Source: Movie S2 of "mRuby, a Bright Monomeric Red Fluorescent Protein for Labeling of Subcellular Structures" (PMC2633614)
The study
The authors engineer a monomeric red fluorescent protein, mRuby, from the sea anemone protein eqFP611, measure its properties and test it as a marker in cultured mammalian cells. An early monomeric variant still carried the natural C-terminal end of eqFP611, which acts as a peroxisomal targeting signal, so it labels peroxisomes.

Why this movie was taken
It follows peroxisomes in living HEK293 cells (human cell line) during mitosis. The cells express the monomeric eqFP611 variant; no drug or other treatment is mentioned. There is one grey-scale panel, in which brightness should be the red fluorescence of the marker. DNA, spindle and cell outline are not separately labelled. The paper images transfected cells 24-48 h after transfection, probably here by wide-field fluorescence, but the microscope for this movie is not stated. Frame interval, total duration and scale are not given, and no clock or scale bar is visible in the first and last frames. Movie S1 has the same caption.

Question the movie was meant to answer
Where are the peroxisomes in the cell during mitosis, and does their distribution change over time?

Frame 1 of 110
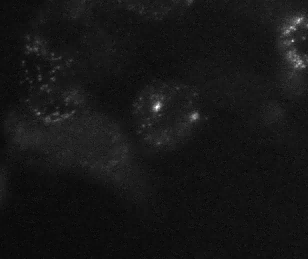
These are HEK293 cells whose peroxisomes, the small single-membrane organelles that oxidise fatty acids and handle hydrogen peroxide, carry a monomeric eqFP611 variant. Its natural C-terminus acts as a peroxisomal targeting signal, probably read by the import receptor PEX5, so each bright dot should be one peroxisome or a tight group. Cells do not normally build all their peroxisomes anew; each daughter must inherit some. In interphase mammalian cells, peroxisomes are spread through the cytoplasm and move along microtubules by dynein and kinesin. Mitosis rebuilds that microtubule network into a spindle, so the movie asks whether peroxisomes are shared out simply by being scattered or are gathered at particular sites.

The central cell is rounded and probably already in mitosis. Its peroxisomes form two populations: faint single dots scattered mainly through the outer cytoplasm, and two compact, bright clusters on either side of a darker middle. The clusters probably mark the spindle poles, with chromosomes and spindle excluding organelles between them, but neither is labelled, and marker aggregates could look similar. Neighbouring cells look like interphase, with many separate peroxisomes around dark, probably nuclear areas. The hazy cell beside them is either out of focus or holds marker not yet imported.

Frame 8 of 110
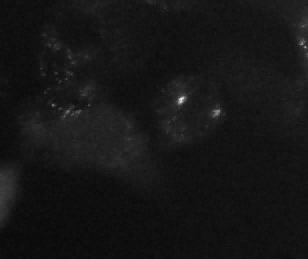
The dividing cell is holding its two peroxisome clusters in place. They stay compact and about the same distance apart, and the darker region between them persists with no sign of a cleavage furrow. If the clusters mark the spindle poles, this steady spacing fits a spindle of constant length, as in metaphase, and argues against anaphase elongation having begun. The neighbours shift in the same direction, so most of the cell's displacement is field drift rather than peroxisome transport.

The fainter single peroxisomes in the outer cytoplasm do not keep a fixed pattern, whereas the clusters do, which suggests the clustered ones are held together. Dynein could do this by carrying them toward microtubule minus ends at the poles, though stable marker aggregates would also persist. Fewer single dots are distinct now, but focus changes over this interval, so this is not evidence that they have joined the clusters.

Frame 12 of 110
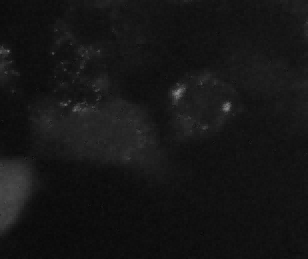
The dividing cell is moving its two peroxisome clusters apart. Their spacing barely changes at first, then grows by about a third over the last two frames. Measured against the drifting neighbours, nearly all of the movement belongs to one cluster, which shifts from inside the cell to its edge, while its partner stays near the opposite edge. The moving cluster also becomes broader and dimmer, so it is probably a loose group of peroxisomes or is partly leaving focus.

If the clusters sit at spindle poles, three things could explain this: the poles separating before metaphase, the spindle tilting into the focal plane, or anaphase elongation. The cell stays round without a furrow, and one pole does nearly all the moving, so tilting or pole repositioning seems at least as likely as anaphase. My earlier reading of a steady metaphase spindle is therefore less secure.

The remaining single peroxisomes now lie mostly around the rim, leaving a dark centre probably filled by spindle and chromosomes.

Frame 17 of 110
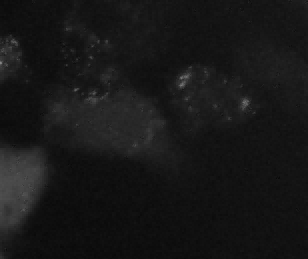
The dividing cell is now probably in anaphase, elongating its spindle and carrying a peroxisome cluster outward with each pole. The gap between the clusters widens steadily by about another 30 percent, faster at first. Corrected for the drift of the neighbours, both clusters now move outward, the one that had stayed still before going roughly twice as far as its partner, and the round cell stretches into an oval along the same axis. This makes the tilting or pole repositioning I favoured earlier less likely, although chromosomes are unlabelled and no clear furrow is visible. In other mammalian cells, anaphase B combines sliding of midzone microtubules with dynein pulling at the cortex; either could act here.

The clusters also loosen. One lengthens across the division axis, then resolves into several spots, so it is probably a group of peroxisomes rather than a single marker aggregate. Single peroxisomes now appear in the formerly dark middle, perhaps because separating chromosomes free that space, though a focus change could also reveal them.

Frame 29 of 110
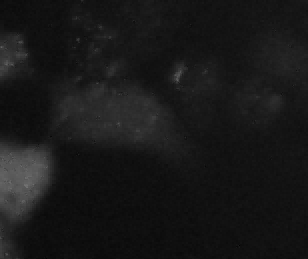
The cell is now dividing its cytoplasm, and each daughter inherits both a peroxisome cluster and scattered single peroxisomes. The oval narrows into two rounded domains, and by about frame 23 a dark gap free of peroxisomes separates them. In other animal cells, an actomyosin ring driven by RhoA closes the furrow at this stage. Membrane is unlabelled here, so a thin bridge could still join the daughters. This division strongly supports the anaphase reading.

The clusters keep separating, by roughly another half of their spacing, and both move outward after allowing for field drift. They remain on the far side of each daughter, away from the division plane, as expected if they stay with the centrosomes. Their later separation probably reflects whole daughters moving apart as well as spindle elongation.

One cluster spreads into spots and then appears as a compact streak, while the other fades into haze. The neighbours' peroxisomes also blur by the end, so focus could account for much of this, and it does not show peroxisome loss or unequal inheritance.

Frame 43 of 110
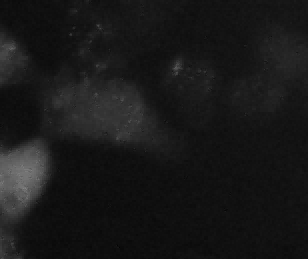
The two daughters have stopped moving apart and now seem to differ in how tightly their peroxisomes are held. The spacing between their clusters is almost unchanged after its earlier steady growth, so spindle elongation is probably over. A dark gap still separates the daughters, but abscission cannot be judged without a membrane label.

One daughter keeps its compact cluster on the side away from the division plane, alongside single peroxisomes that now stand out in a loose row and arc through the rest of its cytoplasm. The other daughter's cluster gives way to a faint, broader patch with a few dots. In other mammalian cells, interphase microtubules regrow after mitosis and let organelles spread by kinesin and dynein, which could be starting here. However, the single peroxisomes sharpen and blur repeatedly as focus shifts, and the second daughter probably lies at a different depth, so dispersal is only suggested. Persistence of the first cluster shows that division alone does not immediately release peroxisomes gathered near the presumed centrosome.

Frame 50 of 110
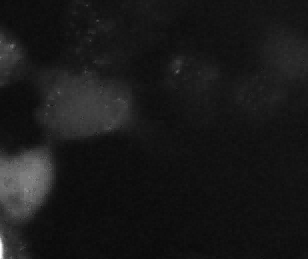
The largest event is now in a neighbour, not the daughters: the hazy cell beside them pulls in its tapered side and its body becomes a compact oval. Its outline barely changes until the last frame step, when the tail facing the open space thins abruptly to a very faint strand while the daughters stay put, so this is neither field drift nor gradual crawling. Probably adhesions let go and actomyosin tension drew cytoplasm back out of the tail. Rounding before mitosis is another possibility, and its peroxisomes now lie mostly near the rim around an even haze, but no paired clusters like those of the first dividing cell are visible. Its edge also sharpens, so focus may exaggerate the change. The brighter cell below it had already drawn back the pointed corner that reached toward it, between about frames 43 and 47, so both cells are remodelling their edges.

The daughter with the compact cluster still holds it on the side away from the division plane, though it now resolves into two or three spots. That supports a group of peroxisomes, perhaps starting to loosen. Its scattered peroxisomes fade while a few reappear in its sister, as expected from shifting focus, so dispersal remains unproven.

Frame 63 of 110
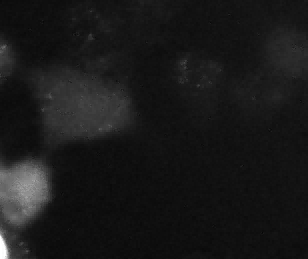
The daughter that kept its compact cluster is now loosening it, and its peroxisomes are spreading through the cytoplasm. The cluster, already split into a few spots, keeps a dominant one to about frame 56, then dims and by frame 60 has opened into a column of separate spots on the side away from the division plane. More single peroxisomes appear around a darker middle, probably the re-formed nucleus. Because individual spots are sharp as the cluster loosens, and the interphase cell's peroxisomes stay about as sharp, blur alone explains this poorly, although a depth change could add some dots. Regrowing interphase microtubules, with kinesin carrying peroxisomes outward, would fit but are not labelled. Its sister shows only haze and occasional dots, so whether it does the same is unclear.

The hazy neighbour briefly re-extends the base of its tail by frame 53, then withdraws it, and the faint strand beyond fades out by about frame 57. The cell stays broad and angular, so the retraction lasts but my earlier suggestion of mitotic rounding now looks wrong. The brighter cell below it draws in its upper corner further, with a ragged edge around frames 55 to 60, probably through actomyosin contraction and membrane protrusion.

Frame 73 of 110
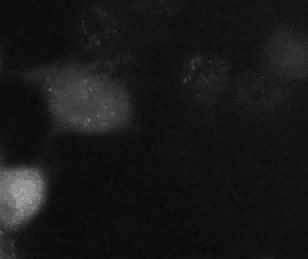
The daughter that loosened its cluster is keeping its peroxisomes unevenly spread rather than scattering them fully. Its brightest ones remain on the side away from the division plane, but the column regroups into short streaks, then into a few separate spots, with fainter peroxisomes across the rest of the cell. This reshuffling fits peroxisomes moving individually, probably along a re-forming microtubule array still focused near the centrosome, though random jostling could contribute. Cluster release therefore looks gradual. The sister shows a few faint dots in haze, with no compact cluster, but its focus is too poor to establish dispersal.

The hazy neighbour draws in its lower side and keeps a thin process on its upper side, as expected for an adherent cell remodelling its attachments with actomyosin. Its peroxisomes now stand out across the whole cell body, so the rim pattern I noted earlier was probably a focus effect rather than their real arrangement. The persistent haze around them could be unimported marker or out-of-focus light.

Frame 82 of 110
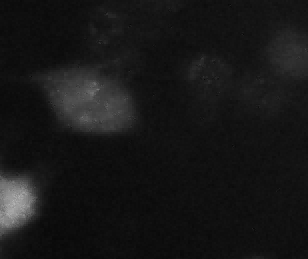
The daughter that released its cluster shows its peroxisomes more faintly, but still unevenly. The bright spots on the side away from the division plane dim into a faint arc, with small dots across the rest of the cell, yet the outer side keeps about the same share of the spot signal as before. Further dispersal is therefore not shown, and weaker focus or bleaching could explain the dimming, because the interphase cell's peroxisomes also lose some contrast. The sister remains too hazy to compare.

The hazy neighbour develops a persistent bright patch of peroxisomes near its middle from about frame 76, with a dimmer one near its lower edge, while its peripheral dots blur. Dynein may be gathering them near the centrosome, but a change in focal depth could bring existing groups into view. The cell stays angular, which argues against mitosis. Its diffuse marker is now about 2.3 times brighter than in frame 1 while the cell-free background has not risen. Most of that rise in total signal came before the cell contracted, so continued synthesis and maturation of the marker probably outpace import, although thickening could add to it.

The brightest cell withdraws its edge, modestly at first and then more abruptly in the last step. The other cells shift the opposite way, so drift cannot explain it; actomyosin contraction with release of adhesions probably does.

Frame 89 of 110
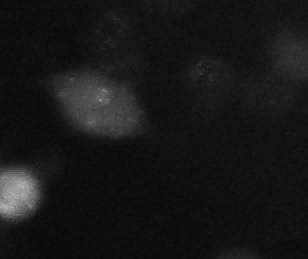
The brightest cell is rounding up. Its angular edge becomes a smooth, nearly circular outline by about frame 87. The visible body first draws in, then shifts toward the hazy neighbour by much more than the slight field drift, so the cell itself is moving. A faint process remains on that side, probably an attachment left behind as actomyosin tension contracts the body. Mitotic entry would produce such rounding, but detachment or stress could too. Brighter patches appear near its far edge, without a clear pair of pole-like clusters, so mitosis is unproven.

The hazy neighbour's central peroxisome group persists and moves with the cell, supporting a real assembly. The dimmer group near its lower edge persists too, so there are two sites, but the cell's angular shape still argues against mitosis.

The daughter again shows streaks on its outer side, then an arc of spots around a darker middle. Its peroxisomes are still concentrated on that side, so dispersal remains incomplete. Its sister shows dots briefly, then blurs.

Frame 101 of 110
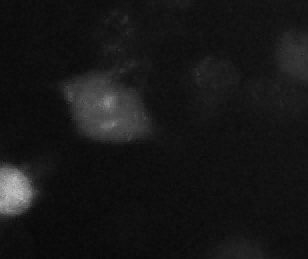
The hazy neighbour now holds two distinct peroxisome groups, the earlier central one and a lower one that has become clearer and more compact. The groups lie slightly closer together than before, with a darker strip between them, and they persist through most frames although the lower one briefly blurs. Dynein may be gathering peroxisomes at one or two microtubule-organising sites. The pair now resembles the first dividing cell's clusters more closely, so my earlier dismissal of mitosis was too firm, but the cell stays angular and its groups do not move apart, so an interphase arrangement remains likely.

The brightest cell remains rounded with its faint process. It briefly pushes out a small bump near frame 91, perhaps a bleb, then gradually draws its near edge back while the field as a whole drifts the other way. The sharper step around frame 100 is partly a shift of the whole field. This suggests continuing cortical contraction rather than steady migration, and a second faint nub is visible on the near side at the end.

The first cell's daughter shows scattered dots, then haze with a faint outer arc. Peroxisomes in the interphase cells sharpen meanwhile, so this fading is probably a focus difference, not peroxisome loss.

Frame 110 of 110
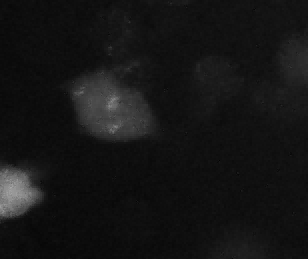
The hazy neighbour now holds at least three peroxisome groups, which weakens the comparison I drew with the first cell's paired mitotic clusters. The new group, near its upper corner, sharpens from a faint dot into short streaks, while the lower group changes from a bar into a compact cluster slightly farther from the central one. The cell stays angular and draws in that corner a little, so an interphase cell regrouping peroxisomes on its microtubules is more likely, although focus probably helped reveal the third group.

The brightest cell breaks its round outline: the small nub on its near side lengthens from about frame 103, fills with marker by frame 106, then broadens until it merges into a blunt point of the body in the last frame. A bleb driven by cortical pressure or renewed actin-based spreading could explain this; its sustained growth slightly favours spreading, but no retraction is recorded to decide.

The first cell's daughter ends as haze with a faint outer arc, while single peroxisomes are still visible in the interphase cell above. A difference in depth or bleaching could hide the daughter's peroxisomes, so their final distribution stays unresolved.

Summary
A dividing cell must give each daughter some peroxisomes. This HEK293 cell appears to do so both by gathering peroxisomes and by leaving others scattered. In frame 1, the rounded cell holds two compact clusters, probably at the spindle poles, and many single peroxisomes in its outer cytoplasm. Cluster spacing is steady to about frame 10, then widens; by frame 17 the cell is an oval stretched along the same axis, consistent with anaphase. By about frame 23 a dark gap marks cytoplasmic division, and by frame 29, with the spacing about 2.6 times its starting value, each daughter has a cluster, far from the division plane, plus single peroxisomes. Separation has largely stopped by frame 43.

One daughter's cluster resolves into spots by frame 50 and opens after about frame 56, leaving an uneven spread through frame 82. Dynein holding peroxisomes at the poles, then regrowing interphase microtubules releasing them, would explain this, but neither is labelled. Meanwhile, neighbours change shape, the hazy one shows peroxisome groups from about frame 76, and its diffuse marker brightens steadily. Frame interval is unknown.

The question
The movie answers partly. In mitosis, peroxisomes lie in two opposite clusters, probably at the spindle poles, and as scattered singles (frames 1 to 10). Their distribution does change: the clusters move apart with the elongating cell (frames 10 to 29), and each daughter receives both populations. After division, one daughter loosens its cluster (frames 56 to 63) and its spread remains uneven.

The companion Movie S1 shows the same course in a second cell: two clusters separate before a visible furrow, and both daughters keep a cluster before it opens. Other studies also report peroxisomes gathering at mitotic spindle poles (PMC12033372). Pole position is still inferred here without spindle or DNA labels. Focus drift prevents counting, so equal inheritance cannot be judged. The sister's later arrangement and the final state at frame 110 are unresolved, and entry into mitosis is not recorded.

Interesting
1. One daughter keeps its cluster long after the cytoplasm divides (frames 29 to 56), and both daughters do so in Movie S1. Peroxisomes may stay tethered near the centrosome until microtubules reorganise. I am confident of the persistence, less of the cause. Imaging peroxisomes with labelled centrosomes and microtubules in three dimensions, with brief dynein inhibition after furrowing, would test it.

2. The angular, hazy neighbour shows one main peroxisome group, then two, then three (frames 76 to 110). This could be interphase gathering on microtubules or response to stress or light. I am moderately sure at least one group is real; focus may have revealed the others. Volume imaging with a microtubule label, nocodazole and reduced light would separate these.

3. The brightest and hazy cells show diffuse marker beside their peroxisomes, and in the hazy cell it rises about 2.6-fold from frame 1 to 110 over a flat background. High expression may exceed import through PEX5, leaving newly made marker in the cytosol. I have moderate confidence in the rise but low confidence in the cause, because thickening of the cell and focus also change brightness. Confocal imaging across expression levels, with extra PEX5 or a mutated targeting signal, would test it.

